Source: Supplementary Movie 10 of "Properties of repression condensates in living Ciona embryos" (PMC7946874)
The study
The authors image Hes repressors and their corepressor Groucho (TLE in humans) in the nuclei of living Ciona embryos, and ask what physical properties these proteins show there. They also test the human proteins HES1 and TLE1 in cultured cells.

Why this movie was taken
It belongs to the human-cell part, in HEK293 cells. It uses the corelet optogenetic system, in which light makes sspB-tagged proteins bind to nuclear iLID-carrying cores, so that oligomerization can be imposed on a chosen protein. Here TLE carries the tag. One nucleus is shown in a single merged panel: HES1::GFP in green, sspB::mCh-TLE in magenta; overlap of the two looks white. Laser scanning confocal, 60x oil objective, 37 °C. Time is in seconds after light activation; the first frame is labelled 0 sec, and no time label is visible in the last frame. The frame interval is not stated. Scale bar 5 µm.

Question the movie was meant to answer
After light activation, does the distribution of TLE and of HES1 in the nucleus change, and how do the two relate to each other?

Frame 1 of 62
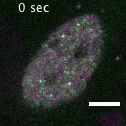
HES1 is a bHLH repressor that binds DNA as a dimer and, from other work, recruits the corepressor TLE: its C-terminal WRPW motif binds the TLE WD-repeat domain, while TLE tetramerizes through its N-terminal Q domain (PMC9692235). One TLE complex can therefore offer several binding sites and help silence target genes. The experiment adds valence to this pair from outside. Blue light opens iLID on the multivalent nuclear cores, sspB docks, and many mCherry-TLE molecules are brought together on each core. HES1::GFP carries no sspB, so if it gathers with TLE it must do so through binding to TLE or to something TLE recruits. That makes HES1 the readout of whether clustered TLE carries its partner along, provided the cores here lack GFP; a published corelet core does carry it (PMC12254321).

At time zero, this HEK293 nucleus holds both proteins dispersed through the nucleoplasm, with little signal in the cytoplasm. The fine mottling mixes pixel noise with what is probably a weak chromatin-scale texture. Both proteins are depleted from a few rounded areas, probably nucleoli. A handful of small puncta already exist: some contain HES1 and TLE together, others look richer in HES1. So a little local assembly precedes any visible light effect, perhaps at preferred chromatin sites or from overexpression, but most of both proteins remains in the dilute pool.

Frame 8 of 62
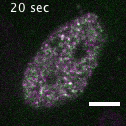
TLE is condensing out of the dilute pool into many small foci throughout the nucleoplasm, within seconds of light activation. The even haze at time zero is already coarser by about 2 to 5 s, and by 20 s TLE-rich spots stand out with darker nucleoplasm between them; TLE contrast has risen by about half. That pace fits fast iLID-sspB docking followed by short-range diffusion: TLE-loaded cores probably cluster with nearby neighbours, so many small assemblies start at once. The nucleolus-like areas stay depleted.

HES1 coarsens in step, with no lag resolvable at the roughly 3 s frame interval, and its pattern matches that of TLE more closely by 20 s than at the start. Untagged HES1 is therefore probably already bound to TLE, or binds it as fast as it clusters. The assembly below the lower nucleolus-like area dips in TLE for the first few seconds, then strengthens with both proteins, and the initially HES1-rich spot near the upper edge now holds about twice as much TLE, suggesting that existing sites can seed growth. Single small spots that look richer in one protein are mostly within the noise. Some weak HES1 spots from time zero did not last, so not all were stable assemblies.

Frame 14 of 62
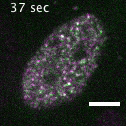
Assembly has shifted from the rapid appearance of new foci to slower consolidation of a few favoured sites. The bright focus beside the lower nucleolus-like area stays in place and keeps both TLE and HES1. From 28 s it carries a short extension containing HES1 and some TLE, still not rounded up at 37 s. It may be docking a small neighbour or spreading along chromatin; a merger is not resolved. The shared focus near the upper edge also becomes more compact and distinct.

HES1 is not simply copying TLE. A HES1-rich patch becomes clear by 34 s against the lower border of the upper nucleolus-like area and persists at 37 s with weaker TLE, while other foci look mainly TLE-rich. HES1 probably has its own anchors, such as DNA or self-association, as well as binding TLE. Many weaker spots flicker between frames, so they are either short-lived, leaving the focal plane, or noise. Substantial dilute signal remains, and foci stay small, probably because chromatin limits how far they can move and merge.

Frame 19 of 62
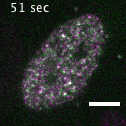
The network of foci is now mostly holding its positions while a few sites mature, with no clear wave of new assembly. A second shared focus, between the brightest one and the nuclear edge, becomes compact by 40 s and keeps both HES1 and TLE through 51 s. The brightest focus and the one near the upper edge also stay put relative to the nucleus. This suggests growth by capture from the surrounding pool, with chromatin or another scaffold probably restraining movement.

The extension of the brightest focus fades and returns without being absorbed, so it is more likely a tethered neighbour or chromatin-bound arm than a fusing droplet.

TLE and HES1 overlap best at these large, durable sites, as expected if clustered TLE offers many HES1-binding sites. The HES1-rich patch by the upper nucleolus-like area persists but shows more TLE at 51 s; its balance varies between frames, so TLE recruitment there is only tentative. A small focus between the two nucleolus-like areas remains TLE-rich from 40 s.

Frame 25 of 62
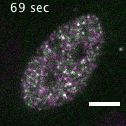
The assemblies have entered a slow phase in which TLE and HES1 are retained at a few sites rather than spreading to many new ones. The clearest gain is near the upper pole, where a weak shared spot becomes a compact focus that stays visible from 57 to 69 s. Local capture could explain this, although a small axial shift could also brighten it. The two strong foci below the lower nucleolus-like area barely move relative to the nucleus. The larger one's side arm does not round up into it; by 63 to 66 s the arm shows its own peak about 0.65 µm away, so it is probably a tethered neighbour rather than part of a fusing liquid body.

The patch under the upper nucleolus-like area now contains clear TLE as well as HES1 at 66 to 69 s, strengthening the tentative case for shared recruitment there. The TLE-rich focus between the nucleolus-like areas persists, with HES1 varying at noise level, so HES1 partitioning still looks uneven. A dual-signal particle outside the nucleus shifts about 1 µm; it is probably a vesicle or aggregate, unrelated to the nuclear cores.

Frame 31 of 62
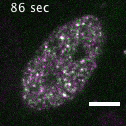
The system has slowed almost to a plateau: TLE and HES1 stay concentrated at the established sites while a few weaker assemblies change. The two strong foci below the lower nucleolus-like area and the shared foci at the upper edge and upper pole hold their places through 86 s. The side arm of the larger lower focus still varies without being absorbed, so fusion remains unsupported. Such fixed positions, with continued co-retention, fit TLE scaffolds anchored to chromatin and holding or rebinding HES1.

Growth continues locally. On the side of the lower nucleolus-like area near the brightest focus, a site at its border brightens in both proteins from about 74 s, and another on the opposite, lateral side strengthens more gradually. The TLE-rich focus between the nucleolus-like areas dims modestly to about 74 s and stays at that lower level, still detectable in its place, either losing some TLE or tilting out of focus. The patch under the upper nucleolus-like area keeps clear TLE, now with relatively less HES1, so the partners' ratio still differs between sites.

At 80 s, particles outside the nucleus show TLE and HES1 signals side by side, probably because they moved between channel exposures. Mobile nuclear spots could likewise look falsely single-protein; the stationary foci are safer evidence of co-assembly.

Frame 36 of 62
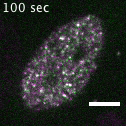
The TLE assemblies stay close to a plateau, and the strongest foci keep both partners without coalescing. The side arm of the larger focus below the lower nucleolus-like area now reads as a second compact focus: from 89 s the two sit roughly half a micrometre apart, both carry TLE and HES1, and they remain distinct in most frames to 100 s. Freely mobile liquid droplets this close might be expected to merge, so separate chromatin anchors probably hold them apart, though gel-like cores could do the same.

The TLE-rich focus between the nucleolus-like areas regains brightness at the same place, peaking at 95 s with more HES1 as well, then weakening again by 100 s. A scaffold that tilted in and out of focus, or lost and recaptured TLE, would explain this. The shared focus on the lateral side of the lower nucleolus-like area keeps gaining both proteins. HES1 content still varies at such weaker sites, consistent with reversible binding, but noise also contributes.

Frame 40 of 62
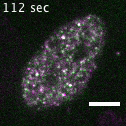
TLE and HES1 remain together at the same durable sites, with local growth at one of them. On the far side of the lower nucleolus-like area from the brightest pair, the shared focus that has been strengthening gradually becomes one of the brightest and carries both proteins equally through 112 s. Slow, matched gain over tens of seconds fits capture of TLE together with its bound HES1, so co-retention is not limited to the few sites followed so far.

Within the close pair, the smaller partner dims after 103 s but is distinguishable again at 112 s, at about the same half-micrometre spacing. The larger focus neither shifts toward it nor clearly grows, so fusion is again unsupported. The smaller assembly has probably lost material to the dilute pool or tilted partly out of focus.

The focus nearer the nuclear edge shows both proteins fully overlapped until 109 s, then a TLE-rich side at 112 s. One frame cannot separate real unmixing from movement between channel exposures. The focus between the nucleolus-like areas carries about as much HES1 as TLE at 109 to 112 s, consistent with reversible binding to TLE or with noise.

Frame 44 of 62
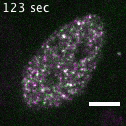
TLE and HES1 assemblies stay anchored while slow growth resumes, and two sites gain TLE clearly. The TLE-rich focus between the nucleolus-like areas, weak at 112 s, is compact by 115 s and stays bright through 123 s, with HES1 rising alongside. At the nuclear periphery near the lower pole, a weak spot gains TLE between 115 and 123 s while HES1 hardly changes, so TLE can accumulate at a site without HES1 matching it. On the lateral side of the lower nucleolus-like area, the bright shared focus dims modestly by 123 s. Local capture and loss would explain these changes, although slight axial drift could mimic any of them.

The TLE-rich side of the focus nearer the nuclear edge does not last as a separate lobe. Both proteins overlap there again by 118 to 123 s, so movement between exposures or noise is likelier than stable unmixing. In the close pair, the smaller partner's HES1-to-TLE balance fluctuates from frame to frame, yet the roughly half-micrometre spacing persists, again without fusion.

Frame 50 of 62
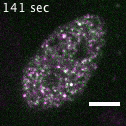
TLE and HES1 remain held at the same anchored sites, and HES1 stays below TLE at the one that gained TLE most recently. The compact focus at the nuclear periphery near the lower pole persists through 141 s, slightly brighter in TLE and with much less HES1, so the imbalance there lasts longer than single-frame noise. The site may sit where HES1 has little DNA to bind or where TLE is held by other partners, though neither is visible here.

The close pair separates most cleanly between 132 and 138 s, when both members carry both proteins. By 141 s the larger is rounder and brighter and the smaller dimmer, but the gap remains, so this is not fusion. Transfer through the dilute pool is possible, but one frame cannot show it.

Elsewhere HES1 content fluctuates at fixed TLE sites: the focus between the nucleolus-like areas looks balanced at 138 s and TLE-rich at 141 s, and the one near the upper edge also turns TLE-rich at 141 s. Reversible HES1 binding would fit, but noise or movement between exposures could do the same.

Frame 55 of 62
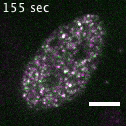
TLE foci keep their places while HES1 fluctuates around them. At the nuclear periphery near the lower pole the focus remains TLE-rich; HES1 looks higher at 152 to 155 s, but the rise is within the usual scatter between frames and is not yet evidence that HES1 is catching up. The focus near the upper edge is balanced again. The one between the nucleolus-like areas looks nearly balanced around 149 to 152 s but TLE-rich at 155 s, so part of this variation is noise or reversible binding.

Local capture continues beside the lower nucleolus-like area. The shared focus at its border broadens into an elongated, sometimes two-lobed assembly, and a neighbour a little over 1 µm away becomes more compact from 146 s. Neither rounds up with the other.

Movements are tiny: the larger member of the close pair and the focus nearer the nuclear edge shift by only about 0.1 µm, as do the foci near the upper edge and under the upper nucleolus-like area, while others move less. Small local chromatin motion carrying tethered assemblies could explain this, but it is near the limit of measurement. The pair's smaller member dims at 144 s, returns, and stays separate.

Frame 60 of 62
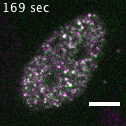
TLE assemblies remain anchored, and HES1 keeps joining them without a steady trend in its ratio to TLE. Beside the lower nucleolus-like area, the compact neighbour of the elongated assembly goes from TLE-rich at 155 s to more balanced by 161 s, dims at 164 s, then carries strong HES1 and TLE at 167 to 169 s. Between that assembly and the close pair, a site that has flickered in TLE since the first half-minute brightens again and now carries HES1 as well in the last two frames. Recapture at a persistent anchor is probable, but a small axial shift could brighten both sites together.

At the peripheral focus near the lower pole, HES1 comes close to TLE only around 161 s and falls back by 164 to 169 s, so reversible binding or noise fits better than steady filling.

The close pair blurs into a shouldered spot near 164 s and is resolved again at 169 s, still about 0.5 µm apart. Almost three minutes of clustering has not visibly fused it, as expected if the assemblies are tethered or gel-like.

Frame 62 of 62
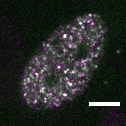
TLE and HES1 end the movie still concentrated at anchored sites, with HES1 content fluctuating over a stable TLE pattern. Between 169 s and the last frame, about 175 s from the frame interval, HES1 rises relative to TLE at the focus between the nucleolus-like areas and at the one nearer the nuclear edge, while the peripheral focus near the lower pole stays TLE-rich. Reversible HES1 binding fits, but changes this brief are near the noise.

The elongated assembly beside the lower nucleolus-like area resolves into two shared foci, so it was probably two tethered neighbours. The close pair's smaller member now looks like a shoulder on the larger, but one frame does not show fusion. The returning spot between them loses some HES1 but keeps its TLE.

Overall, light rapidly turned dispersed TLE into many small assemblies, and untagged HES1 became punctate in step across the nucleus, most visibly at the durable sites, consistent with recruitment through TLE. Both proteins also remain diffuse, and some sites preceded visible clustering.

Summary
HES1 is a DNA-binding repressor that, from other work, recruits the tetrameric corepressor TLE through its WRPW motif (PMC9692235). Here light makes sspB-tagged TLE dock onto multivalent nuclear cores, while HES1 carries no sspB and can join only through its own interactions. At 0 s both proteins are mostly dispersed and depleted from nucleolus-like areas, with a few small puncta already present. TLE coarsens from about 2 to 5 s and forms many distinct foci by 20 s, by which time about half of its whole-movie gain in contrast is done. HES1 becomes punctate with the same time course. Growth then slows, nearly pausing from about 70 to 105 s, and resumes slowly: contrast reaches almost 90% of its final value by about 75 s and is still rising at the end, about 175 s. Strong foci hold position while weaker ones brighten, dim or return. Foci stay small and neighbours are not seen to fuse, probably because chromatin tethers them or their material is gel-like; in another corelet study, coalescence was frequent (PMC12254321). Diffuse TLE and HES1 remain throughout, falling only by roughly 6% and 17% while mean nuclear signal stays constant.

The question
Yes: TLE goes from largely dispersed at 0 s to many small foci by 20 s, and HES1 redistributes with it, with no resolvable lag. Allowing for frame noise, the fine patterns of the two correlate at about 0.84 at the start, 0.93 by 20 s and 0.96 at the end, and changes in one are mirrored in the other. The overlap is close but not in a fixed ratio: the peripheral focus near the lower pole stays TLE-rich from about 125 s. The movie answers redistribution clearly and the relationship partly. Recruitment of HES1 by clustered TLE is the likeliest reading, but the two already share a pattern before visible clustering, and this movie has no dark, untagged-TLE or WRPW-mutant control. It also assumes the cores lack GFP; a published corelet core carries it (PMC12254321). Noise and movement between channel exposures limit comparison at single small foci.

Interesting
First, existing sites may seed assembly. Three puncta present at 0 s (near the upper pole, near the upper edge and beside the lower nucleolus-like area) coincide with strong foci at the end. Even without them, the faint HES1 texture of the first two frames predicts HES1's own pattern at about 20 s (correlation 0.65) and at the end (0.37), whereas a shifted pattern does not; TLE behaves similarly. I am fairly sure of the persistence, less of seeding, since both could follow chromatin density. In the companion movies where HES1 itself carries the tag, one wild-type nucleus starts patterned and changes little, while one DNA-binding-mutant nucleus starts almost even and forms compact, well-separated foci. That fits DNA binding setting where assemblies start, and perhaps limiting their growth. Repeating this TLE experiment with the mutant HES1 would test it.

Second, a pair of foci about half a micrometre apart stays distinct in most frames from 89 to 169 s, with brief blurred or shouldered frames including the last. This suggests tethering or gel-like cores, with moderate confidence. FRAP, faster 3D imaging and labelled chromatin loci would separate these.

Third, the HES1-to-TLE ratio differs between sites. The brightest focus is balanced over the last minute, whereas the peripheral one holds much more TLE than HES1 on the same display scale, consistently across frames. HES1 may be limiting, or TLE may be held there by other partners. I am moderately confident of these lasting differences, but not of the frame-to-frame swings, which are near the noise; simultaneous two-channel imaging, FRAP of HES1 and titrated HES1 expression would test it.

